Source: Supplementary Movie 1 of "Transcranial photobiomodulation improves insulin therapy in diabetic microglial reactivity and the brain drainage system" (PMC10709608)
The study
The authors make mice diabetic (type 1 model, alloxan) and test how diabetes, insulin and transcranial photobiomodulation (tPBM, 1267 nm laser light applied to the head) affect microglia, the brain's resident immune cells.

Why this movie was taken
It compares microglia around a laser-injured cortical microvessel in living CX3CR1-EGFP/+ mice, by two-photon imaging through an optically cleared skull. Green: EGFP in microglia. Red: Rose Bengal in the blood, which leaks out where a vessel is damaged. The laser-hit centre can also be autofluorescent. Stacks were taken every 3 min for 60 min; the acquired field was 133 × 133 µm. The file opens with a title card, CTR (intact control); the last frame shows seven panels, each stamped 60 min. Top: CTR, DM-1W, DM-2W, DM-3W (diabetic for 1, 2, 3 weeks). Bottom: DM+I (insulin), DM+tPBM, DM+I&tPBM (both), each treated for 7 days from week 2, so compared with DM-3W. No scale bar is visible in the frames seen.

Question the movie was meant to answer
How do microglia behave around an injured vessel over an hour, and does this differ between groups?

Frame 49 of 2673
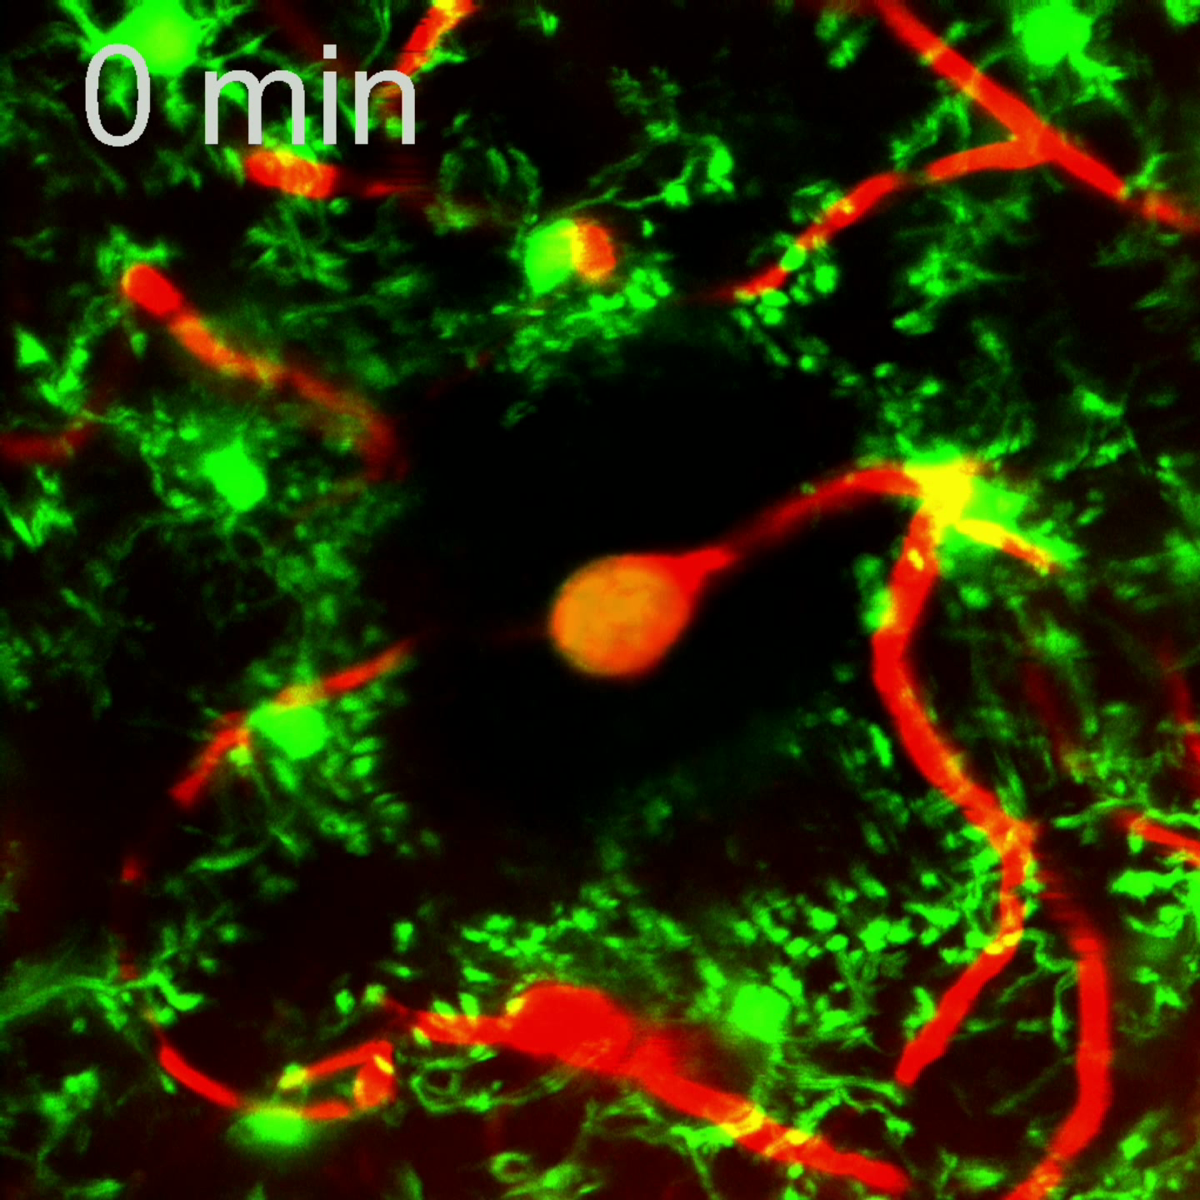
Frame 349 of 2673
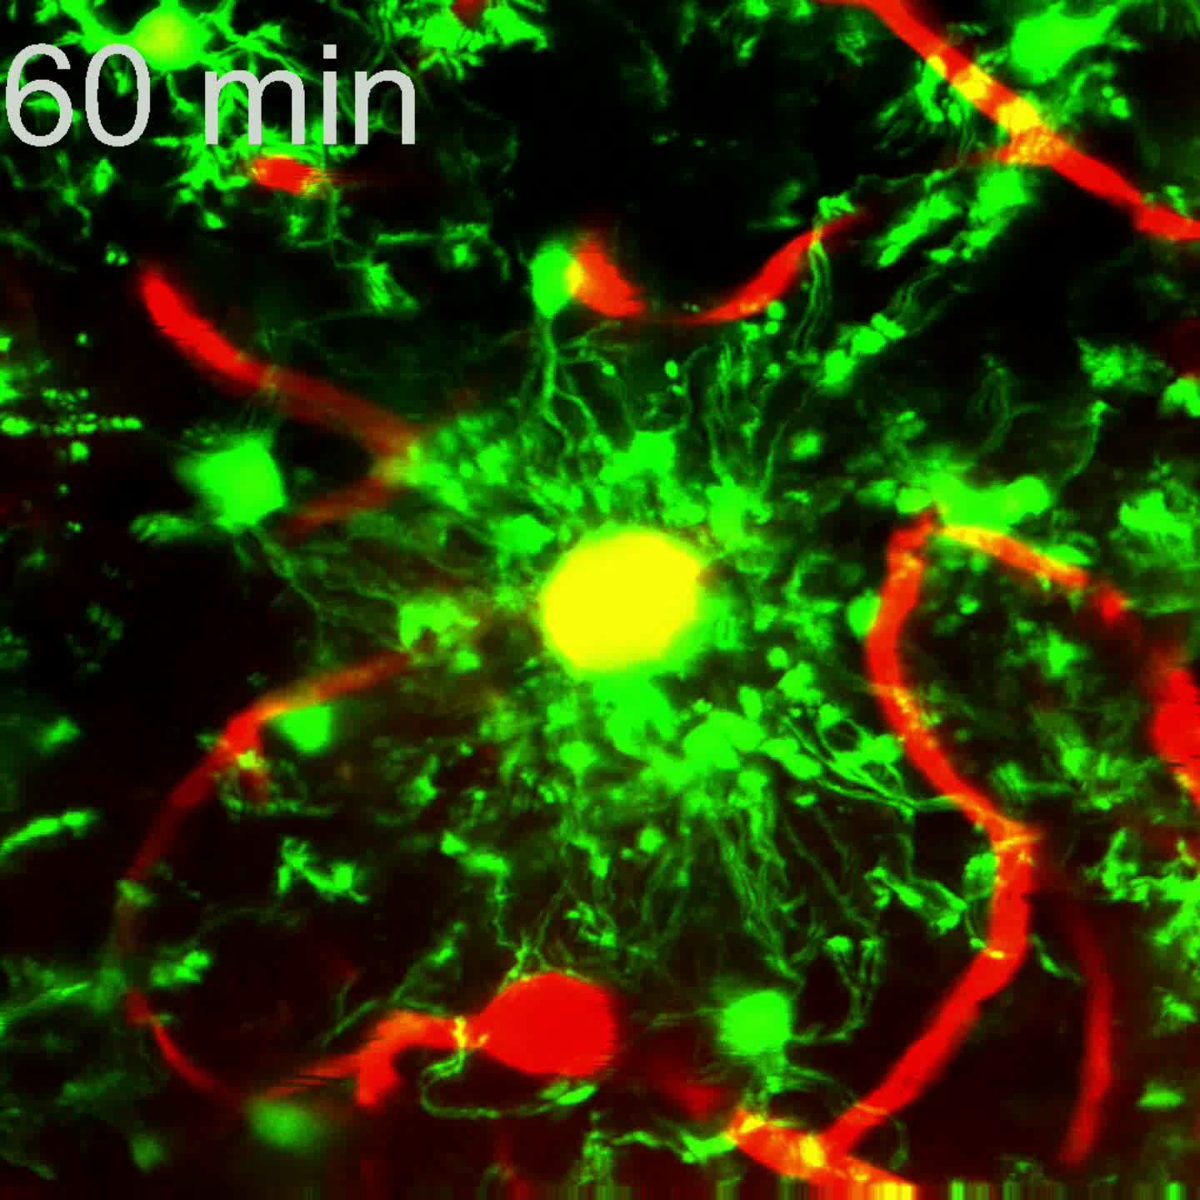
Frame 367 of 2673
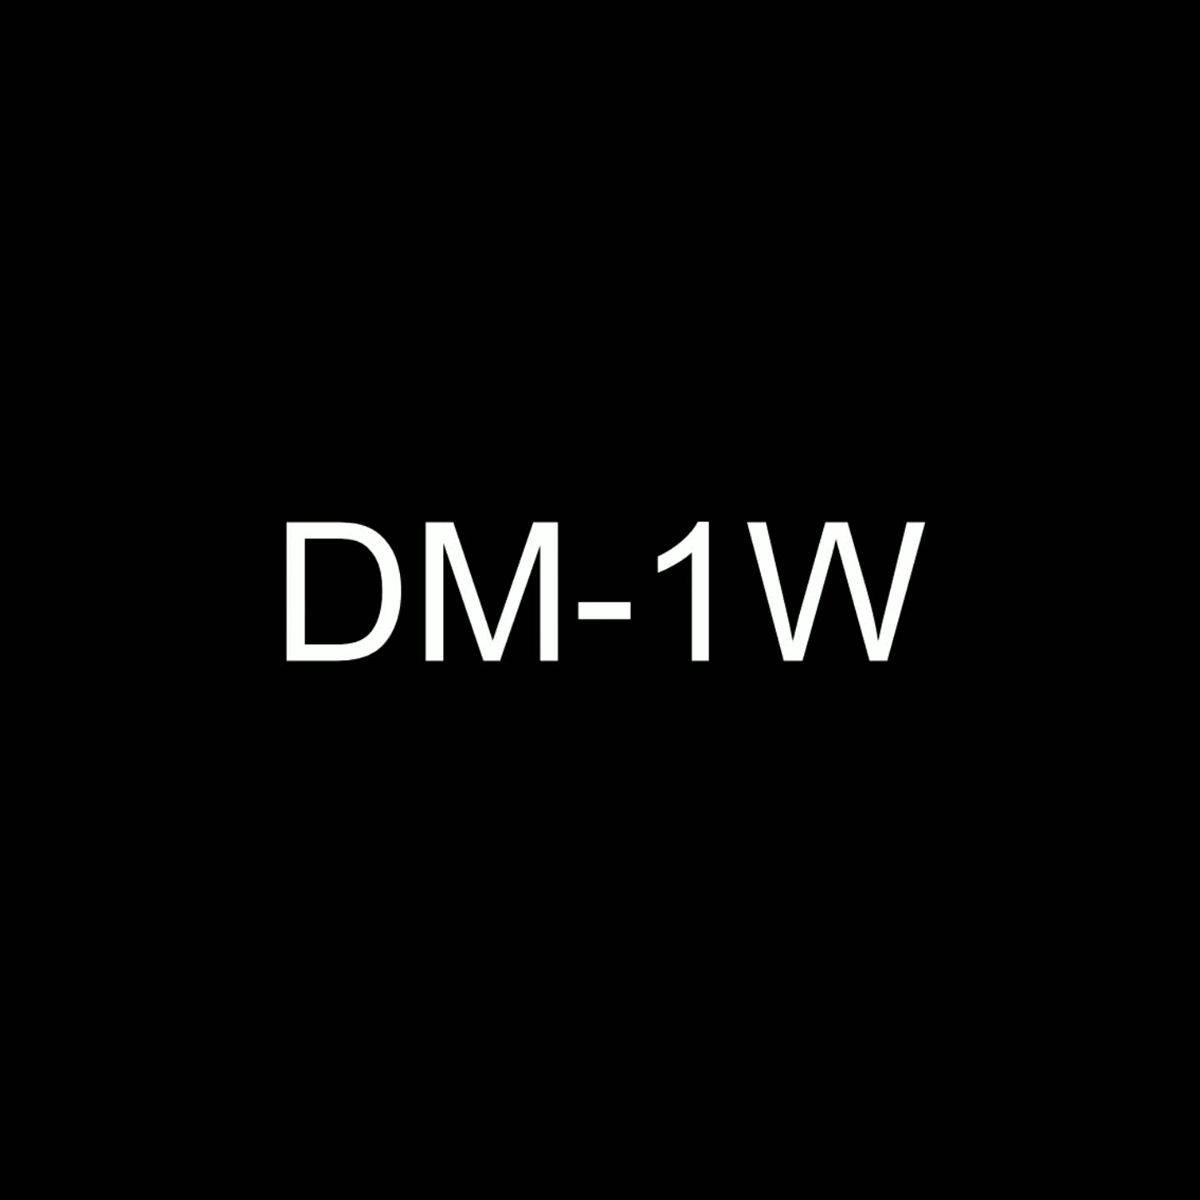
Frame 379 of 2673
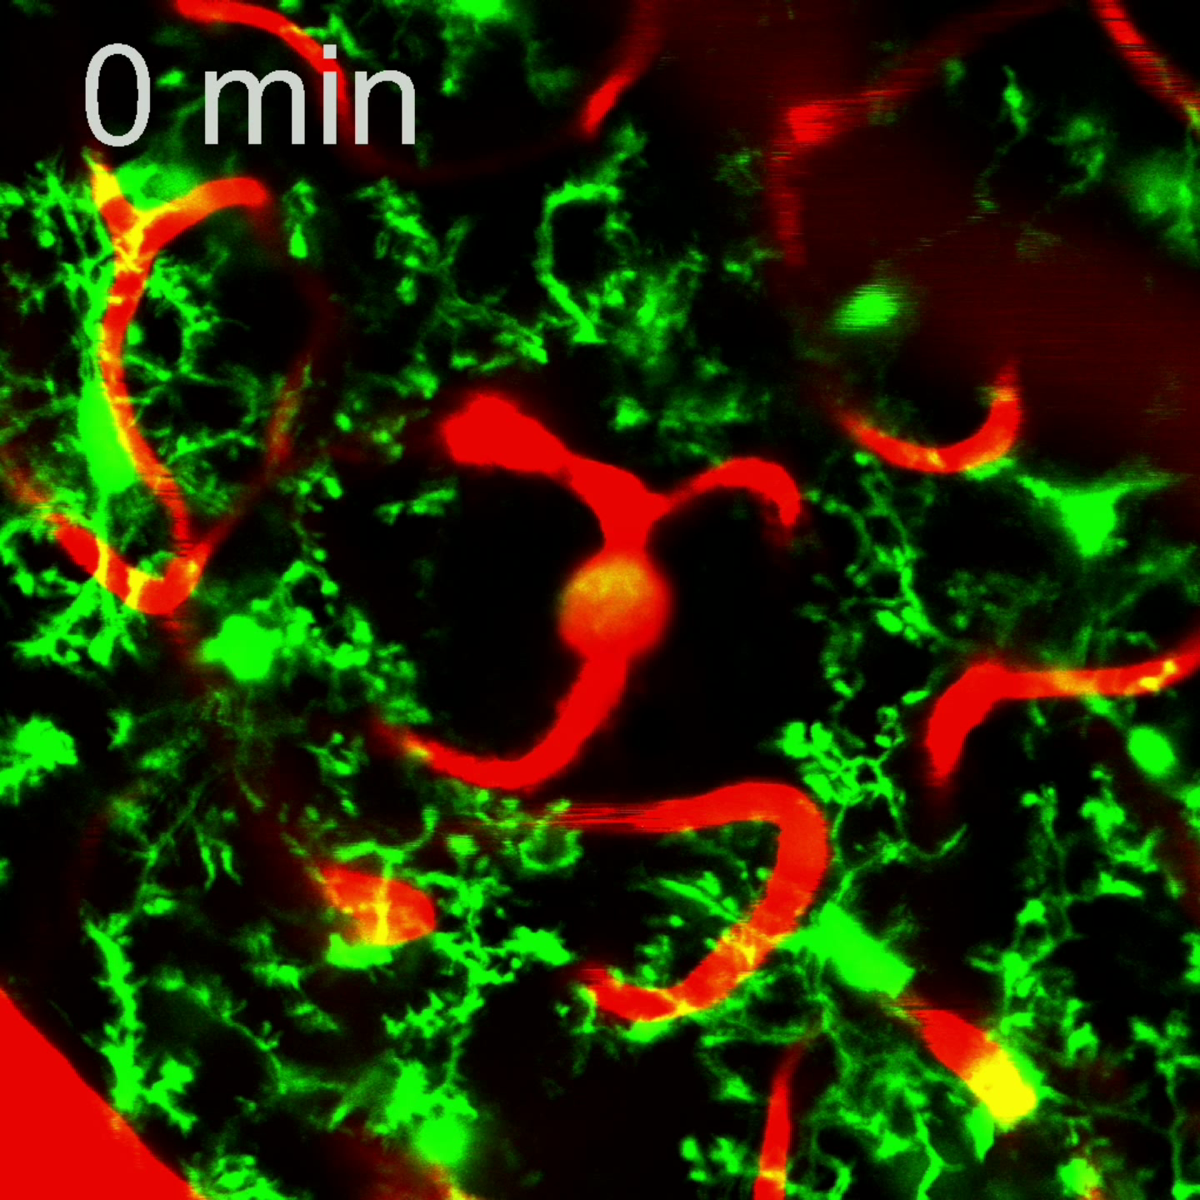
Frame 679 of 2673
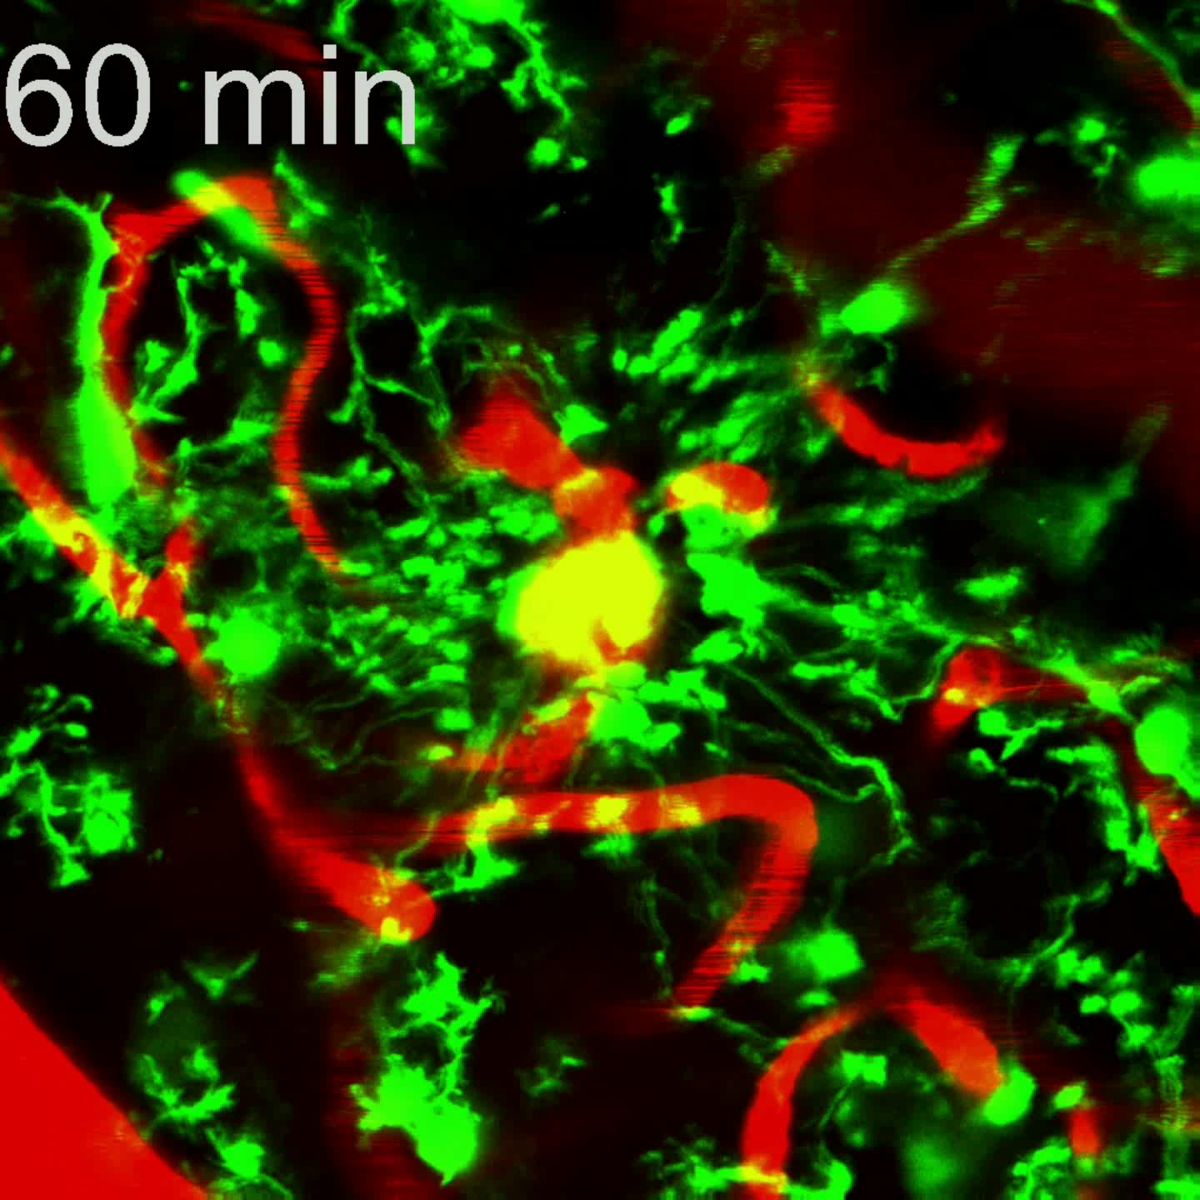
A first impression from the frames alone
The approach is slowed in diabetes, but wrapping after contact takes a similar time in most animals. Using the noted contact times, the core or rim brightens roughly 6-15 min after first contact in most animals: one-week contact at 24-30 min with a bright core by 39-48; two-week contact near 33 with a ring in the mid-40s; three-week contact at 45-48 with bright caps by 57-60; insulin contact near 30 with encirclement by 45; tPBM contact at 27-30 with saturation by 33-36. The large group difference is therefore in the time spent crossing the gap. Inference: steering or extension is impaired while adhesion, spreading and wrapping are relatively spared. Autofluorescence contaminates the brightness, and the three-week record ends before wrapping is complete.

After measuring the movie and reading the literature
Diabetic microglia arrive late; normal wrapping not shown
In diabetic mice the brain's immune cells take longer to reach an injured vessel, as the paper reports, but the idea that they then wrap it normally is not borne out: in the authors' data all four three-week mice gathered fewer branches beside the burn than any control, while the speed of wrapping after contact could not be settled.

The test this claim needs could not be run: wrapped surface in 3D, with autofluorescence separated, in many animals and past 60 min at three weeks. The nearest tests give a split answer.

When a small brain vessel is burned, microglia send branches inward and close around it. The reader proposed that diabetes slows the journey but spares the wrapping.

The journey is slower. First contact in the movie came at 18 min in control, 24 at one week, 30-33 at two weeks and 51 at three weeks, one burn each. The paper reports this slowing in four mice per group. The starting gap was not longer at three weeks.

Timing after contact is undecided. I aligned each 10-degree sector around a core to its own contact. The rim was half-bright within 6 min in 21 of 32 sectors in control, 10 of 25 at one week, 24 of 33 at two weeks, 7 of 17 at three weeks, 30 of 30 with insulin, 33 of 33 with tPBM and 14 of 32 with both. That is not ordered by diabetes stage, and sectors within one burn are not independent animals. Two-week, insulin and tPBM burns favour the reader; one-week, three-week and combined burns do not. Field-wide brightness steps affect the two-week and combined burns, and the three-week field dims, so even these counts are soft.

The amount of convergence counts against sparing. By eye from Fig. 2g, maximum occupancy beside the burn was lower in 4 of 4 three-week and 4 of 4 two-week mice than in any of 4 controls. The two-week curve had levelled off, so this is not only a short record. Both three-week burns shown, in the movie and in Fig. 4a, lack a bright core or complete rim at 60 min.

Onset-aligned curves from Supplementary Fig. 1f also rise more slowly at three weeks: 16.5 min from 5 to 50% against 7.3 in control, beyond reading error. I no longer count this as slow wrapping. The ring lies outside the core, and the last 10 um of approach took a median 15 min at three weeks against 3 in control, so a slow front alone could explain it. Scaled to own maximum, the group curves fill in roughly similar times.

What is seen: late arrival, and lower accumulation. What is untested: wrapping itself, and the cause. Lower P2RY12 acting on both is inference. The nearest paper that separates the steps found convergence impaired without P2Y12. Little is left as new.

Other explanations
1. Approach impaired, wrapping timing spared (the reader). For: 2W, insulin and tPBM burns fill quickly after contact (24/33, 30/30, 33/33 sectors within 6 min); relative time courses alike. Against: 3W (7/17), 1W (10/25) and combined (14/32) do not; low maximum in 4/4 3W and 4/4 2W mice. The 2W value is inflated by a field-wide step at 30 min. About 25% for timing alone; about 10% if amount of convergence is included.
2. Apparent timing is shaped by display: autofluorescence, saturation, field-wide steps, dimming 3W field. Dimming would also exaggerate the 3W shortfall in the movie, which goes against my reading. Frame-scaled threshold keeps the contact order. About 60% that it shapes part of the brightness timing; can hold together with any other reading.
3. Longer starting distance, as in P2Y13 knockouts. Median gap 24.8 um in 3W, 27.7 in CTR, one burn each. About 5%.
4. Different burn dose between animals: dose not known, radii overlap. About 10%.

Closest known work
Nearest: PMC10709608 (source, opened): slower fronts and lower accumulation in diabetes. Left as new: only the contact-aligned re-reading, which gives no firm result.
PMC7769883 (passages opened): directed movement and convergence measured separately after laser injury; P2Y12-null processes move in, pause about 40 um out, converge late. Same split; the late step is impaired, opposite to the reader's claim; no diabetes.
PMC6916289 (passages opened): P2Y13 loss lengthens arrival at normal speed through longer distance; no diabetes, no wrapping step.
PMC10929239 (passages opened): APOE4 microglia with less P2RY12 extend more slowly and cover amyloid less early; slices.
PMC4634193 (passages opened): after seizures, velocity to a laser lesion unchanged.
PMC8421455 (passages opened): cites P2RY12-dependent closure of the injured barrier (Lou 2016, not opened).
PMC12541322 (title and opening only): retinal microglia surveillance raised in diabetic mice.
Eight searches gave no paper separating contact from wrapping in diabetes.

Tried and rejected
Core brightness as a wrapping measure: rejected for autofluorescence, saturation and field-wide steps. Fixed thresholds 80/120/160: contact order holds, 90% coverage time does not. Frame-scaled threshold: same contact order. Starting distance as cause: not seen. Slower ring rise as proof of slow wrapping: used in the first version of this report, now withdrawn, because a slow front alone can produce it. First segmentation run returned nothing; replaced by a check. Supplement curves could not be digitised by code and were read by eye.

